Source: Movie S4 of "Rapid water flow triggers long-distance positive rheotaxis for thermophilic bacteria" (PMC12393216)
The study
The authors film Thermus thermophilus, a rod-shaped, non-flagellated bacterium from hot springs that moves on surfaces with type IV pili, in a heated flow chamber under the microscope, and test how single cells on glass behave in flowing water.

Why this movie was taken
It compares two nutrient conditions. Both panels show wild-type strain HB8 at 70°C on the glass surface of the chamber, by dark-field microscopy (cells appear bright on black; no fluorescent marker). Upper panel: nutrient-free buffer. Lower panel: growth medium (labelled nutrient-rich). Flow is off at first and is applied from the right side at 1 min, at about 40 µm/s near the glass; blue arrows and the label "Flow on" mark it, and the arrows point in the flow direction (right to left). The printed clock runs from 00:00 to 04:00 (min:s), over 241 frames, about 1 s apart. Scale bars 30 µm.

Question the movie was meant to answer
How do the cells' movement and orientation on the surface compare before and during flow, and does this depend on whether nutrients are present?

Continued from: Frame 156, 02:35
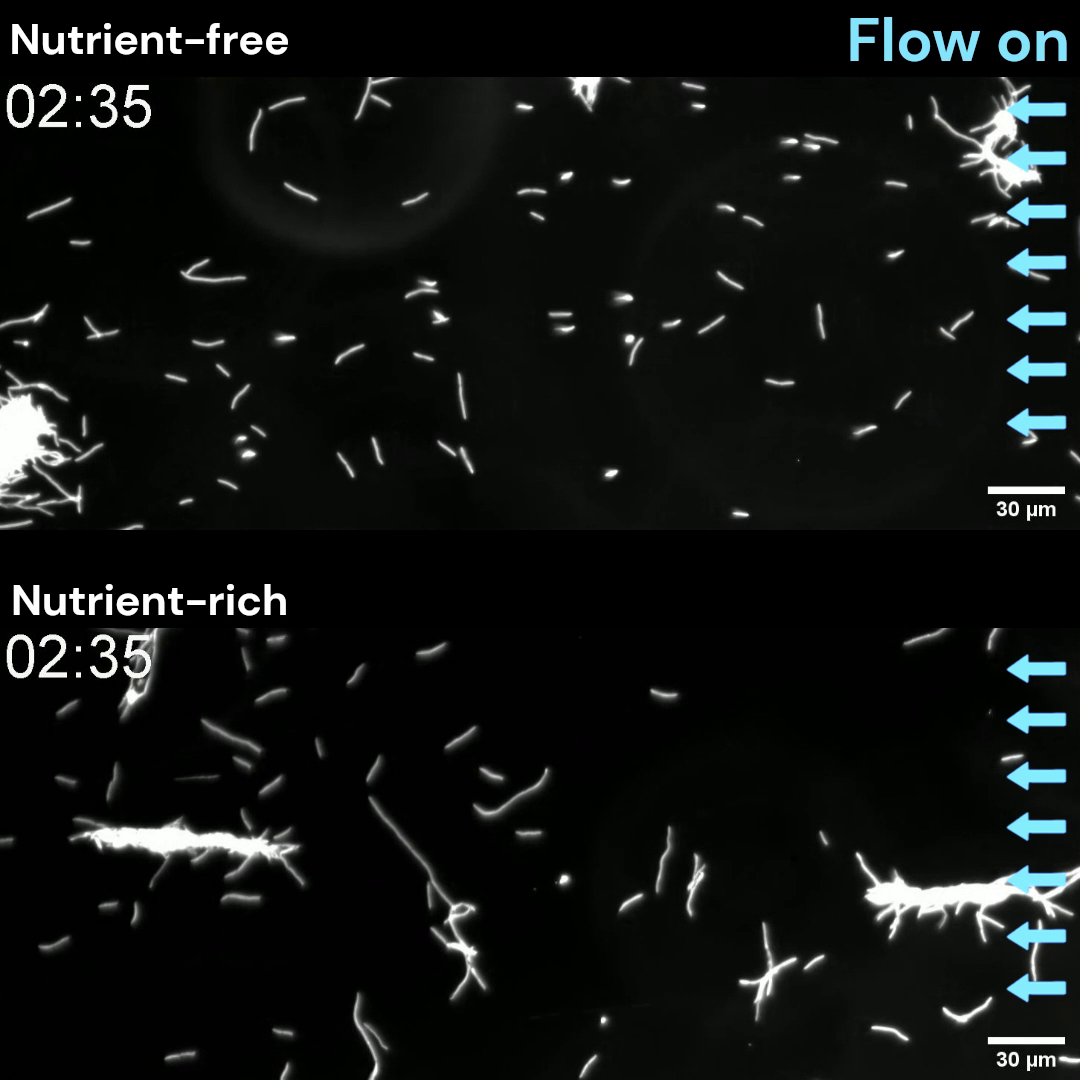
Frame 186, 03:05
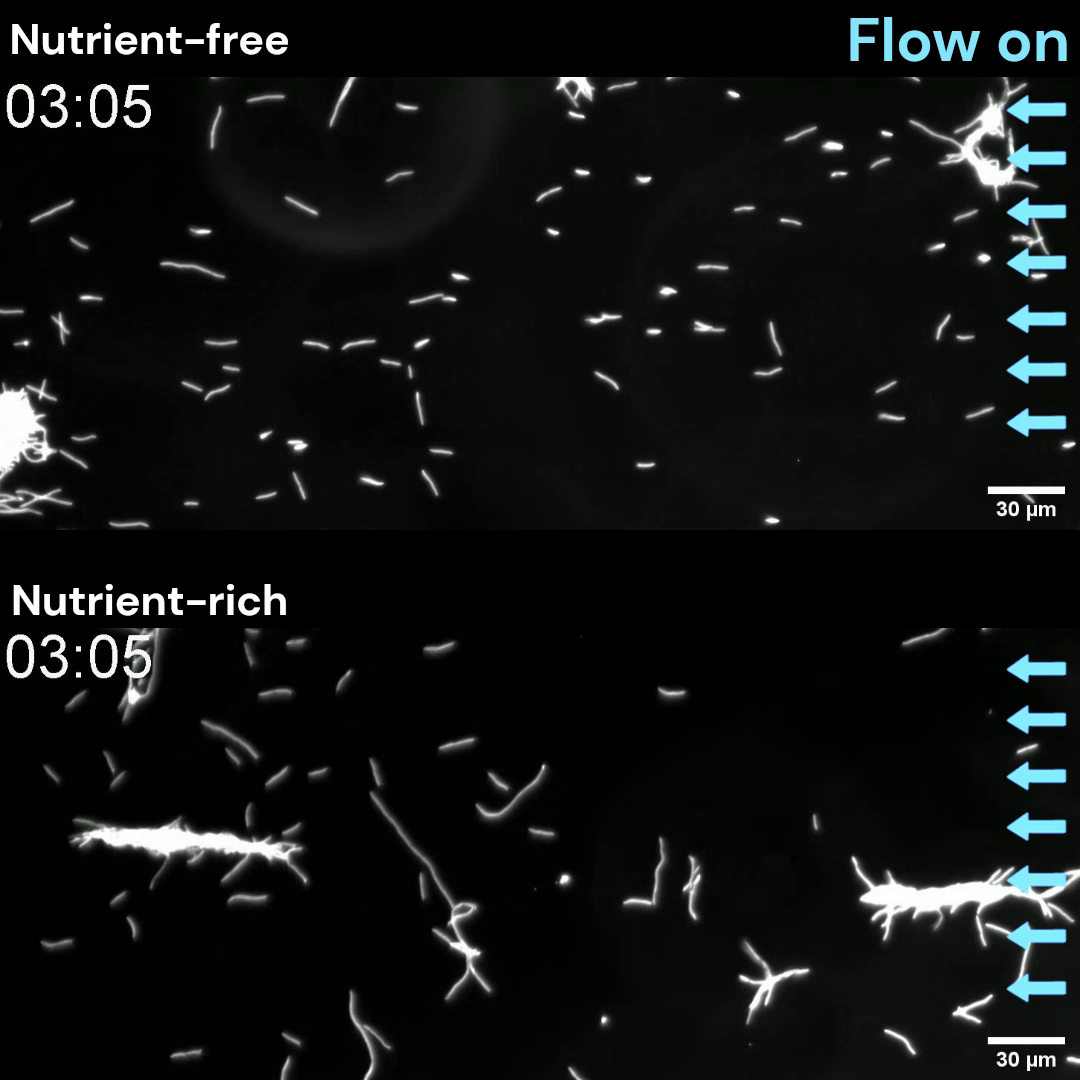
In buffer, the cells keep walking upstream, and posture still decides the outcome. Compact and short flow-aligned cells mostly gain 6–19 µm, about 0.2–0.6 µm/s, while several rods lying across the current lose 14–18 µm, probably because drag on their length exceeds what their pili can hold.

Switching stays reversible, and contact is only a temporary obstacle. The walker that stalled against a rod shortens into a bright compact body, pulls free and moves on about 8 µm, then stretches out along the flow. Lifting one end may have helped it clear the rod. Another rod stays bright with its downstream end blurred before settling flatter, and a second walker has just caught up with a rod ahead of it.

In medium, rods still lie flat and the two spots remain fixed. Several rods near the flow axis edge 3–5 µm upstream, while some steeper ones slip. Their average, slightly under 0.1 µm/s, is no higher than the same drift in that direction before flow, so flow has not visibly steered these cells.

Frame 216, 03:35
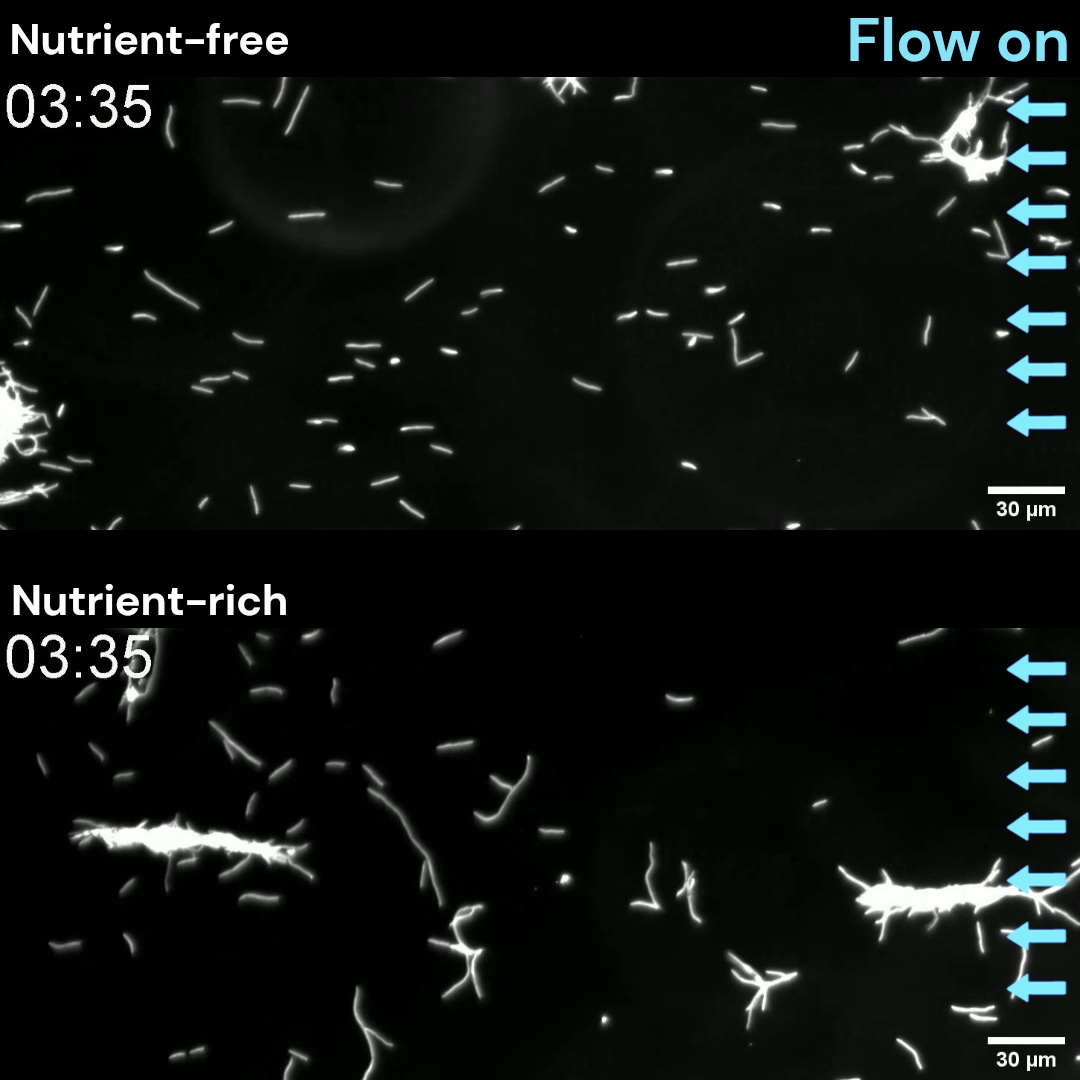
In buffer, the cells keep pulling themselves upstream, and most walkers now lean along the flow rather than stand straight. They gain about 7–19 µm, roughly 0.2–0.6 µm/s. Several I can follow since they rose remain bright and 7–8.5 µm long, whereas they measured about 9 µm and were dim when flat. One end is therefore probably still raised, leaning lower in the current. A few dim, longer rods creep upstream too, seemingly flat, so a raised body may not be strictly required. One flow-aligned rod advances about 10 µm, brightening into a compact body partway before lengthening again.

Alignment alone does not guarantee upstream travel: a rod only slightly oblique to the flow slips about 17 µm downstream and meets an upstream-moving rod. Perhaps its pili pull from the downstream pole, or its grip is weak. Steeper rods lose about 6–13 µm, and two rods joined at an angle drift downstream together, probably because the lateral one adds drag.

In medium, several flow-aligned rods edge about 3–7 µm upstream, while others hold or slip, and one short rod turns from across the flow toward it. Their average pace still only matches the drift before flow, and there is no obvious standing; the two fixed spots remain.

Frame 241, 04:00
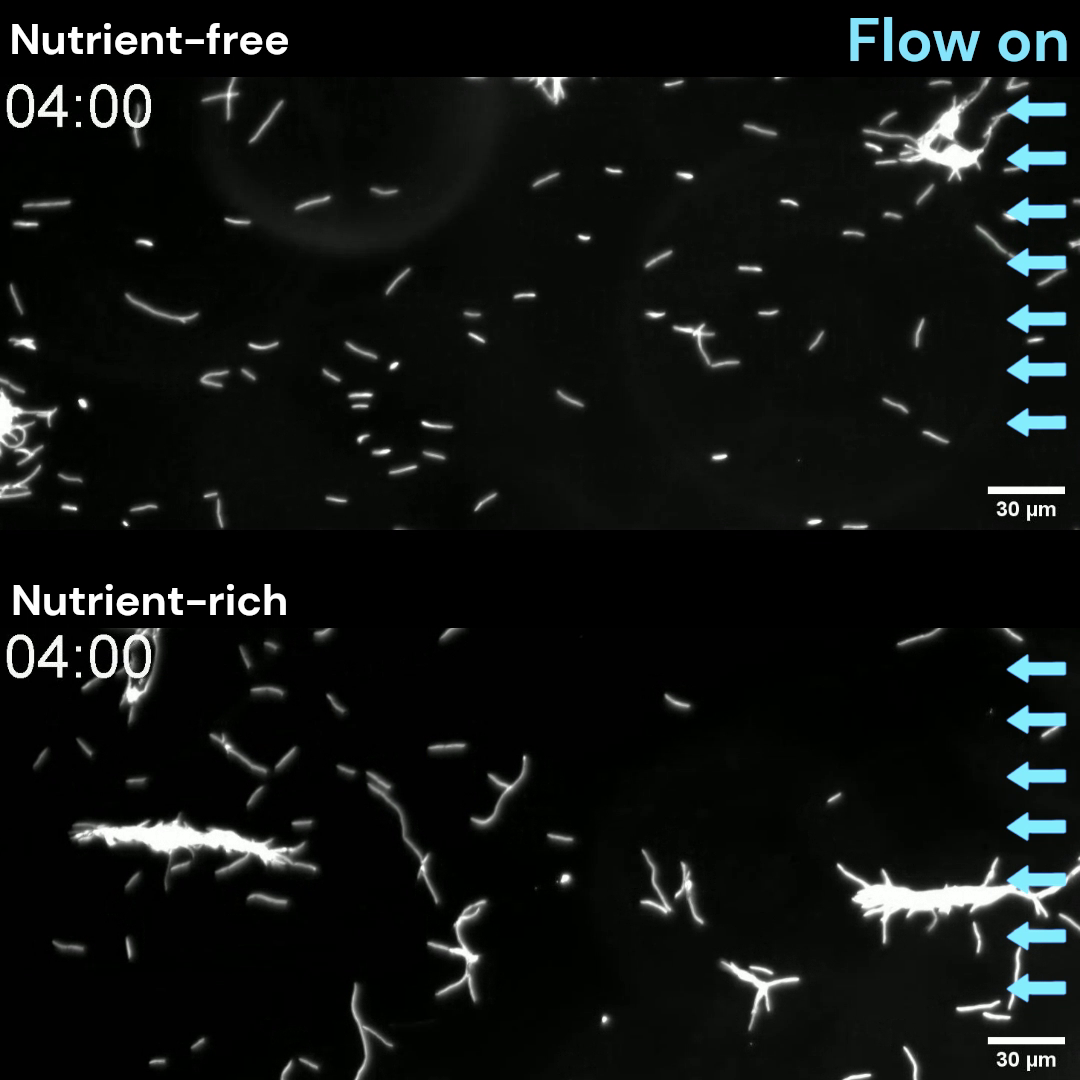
In buffer, Thermus cells sustain upstream crawling to the end of the movie, three minutes into flow. Compact and short flow-aligned cells gain roughly 6–14 µm in 25 s, still about 0.2–0.6 µm/s, so the response shows no sign of fading. Few round spots are left, but most walkers stay shorter and brighter than flat rods, so they probably lean low with the leading pole anchored and pulling while drag trails the body behind. About three quarters of the elongated cells now lie within 30° of the flow axis, against under half just before flow.

Oblique and lateral rods lose about 8–14 µm, though one nearly holds its place. Opposite travel produces encounters: an angled pair slides downstream into upstream-moving rods and tangles with them. Another pair slides apart and separates, so contacts remain reversible. The upper clump also slips about 8 µm downstream.

In medium, several flow-aligned rods edge only 2–6 µm upstream, while others hold or slip; clumps and both spots stay put. Only about half of the rods lie near the flow axis, little changed, and as many as before lie across it. Nutrient-free conditions thus accompany faster, more coherent upstream movement. Clumping in medium could contribute, and pilus involvement remains inferred here.

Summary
*Thermus* cells probably crawl by extending, attaching and retracting polar type IV pili; pili are not visible here. From 00:00 to 01:00, cells in both panels crawl without a common heading, about twice as fast in buffer as in medium. Some residual creep is present: loose bodies in medium, and side-on rods in buffer, drift toward the later downstream side. Buffer cells also switch between lying flat and compact, probably upright, postures, and the short bright bodies fall from about sixteen to five. Flow at 01:00 clears loose material, but most attached cells hold.

In buffer, more than half of the followed cells first slip downstream (01:05–01:35). The short bright bodies then rise from about five to sixteen between 01:25 and 01:40, back to the level at 00:00. By 02:05 many move upstream at about 0.3–0.6 µm/s, against the drag, so they must be pulling actively. Drag probably trails the body behind an anchored upstream pole, keeping the pull pointed upstream. Long rods, mostly oblique or across the flow, slip downstream instead. Upstream travel lasts to 04:00, by then mostly in leaning, flow-aligned cells.

In medium, cells stay flat and motile but slow. The small upstream drift of flow-aligned rods, up to about 0.1 µm/s, is no greater than before flow.

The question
Before flow, neither condition shows a common heading (00:00–01:00). During flow, many buffer cells stand, align and move upstream (01:35–04:00, clearest from 02:05): rods within 30° of the flow axis rise from 44% to about 75%, while oblique and lateral rods tend to slip. Cells in medium keep mixed orientations (40% to about 50% within 30°) and mostly shift 1–7 µm per 30 s, with no upstream bias that flow can be shown to have caused.

The movie clearly shows the upstream response in buffer. It answers the nutrient question only partly: the contrast is strong, but there is one field per condition, and the medium cells are more clumped and slower even before flow. It does not identify the sensor or prove pilus involvement. In the study's companion recording, cells lacking the retraction motor PilT1, or both PilT1 and PilT2, stay essentially in place under flow, which supports retraction as the motor.

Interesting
Delayed standing. Compact cells surge about 25–40 s after flow starts, although drag acts at once. Cells may be sensing flow or redeploying pili, but equally many short bright bodies at 00:00 show that standing does not require the flow step. Moderately sure of the delay, unsure of its cause. Test: repeated flow steps and reversals with labelled pili, in wild type and retraction-motor mutants.

Posture and length may set the outcome. Upstream movers look about 7–8 µm long, downstream movers about 13 µm, perhaps because a long side-on body catches more drag than its pili can hold. Fairly sure of the link with orientation and apparent length; part of the shortness is tilt, so less sure of true length. Test: track true length, angle and velocity over several flow speeds, using length-matched cells from both media.

Walkers may stay raised. Cells that shorten and brighten as they begin walking mostly remain bright and shorter than when flat until 04:00, so upstream travel may use a leaning, one-pole posture throughout; a few seemingly flat rods also gain ground. Moderately sure, since posture is inferred from shape and brightness. Test: side-view or three-dimensional imaging of single cells through flow onset.

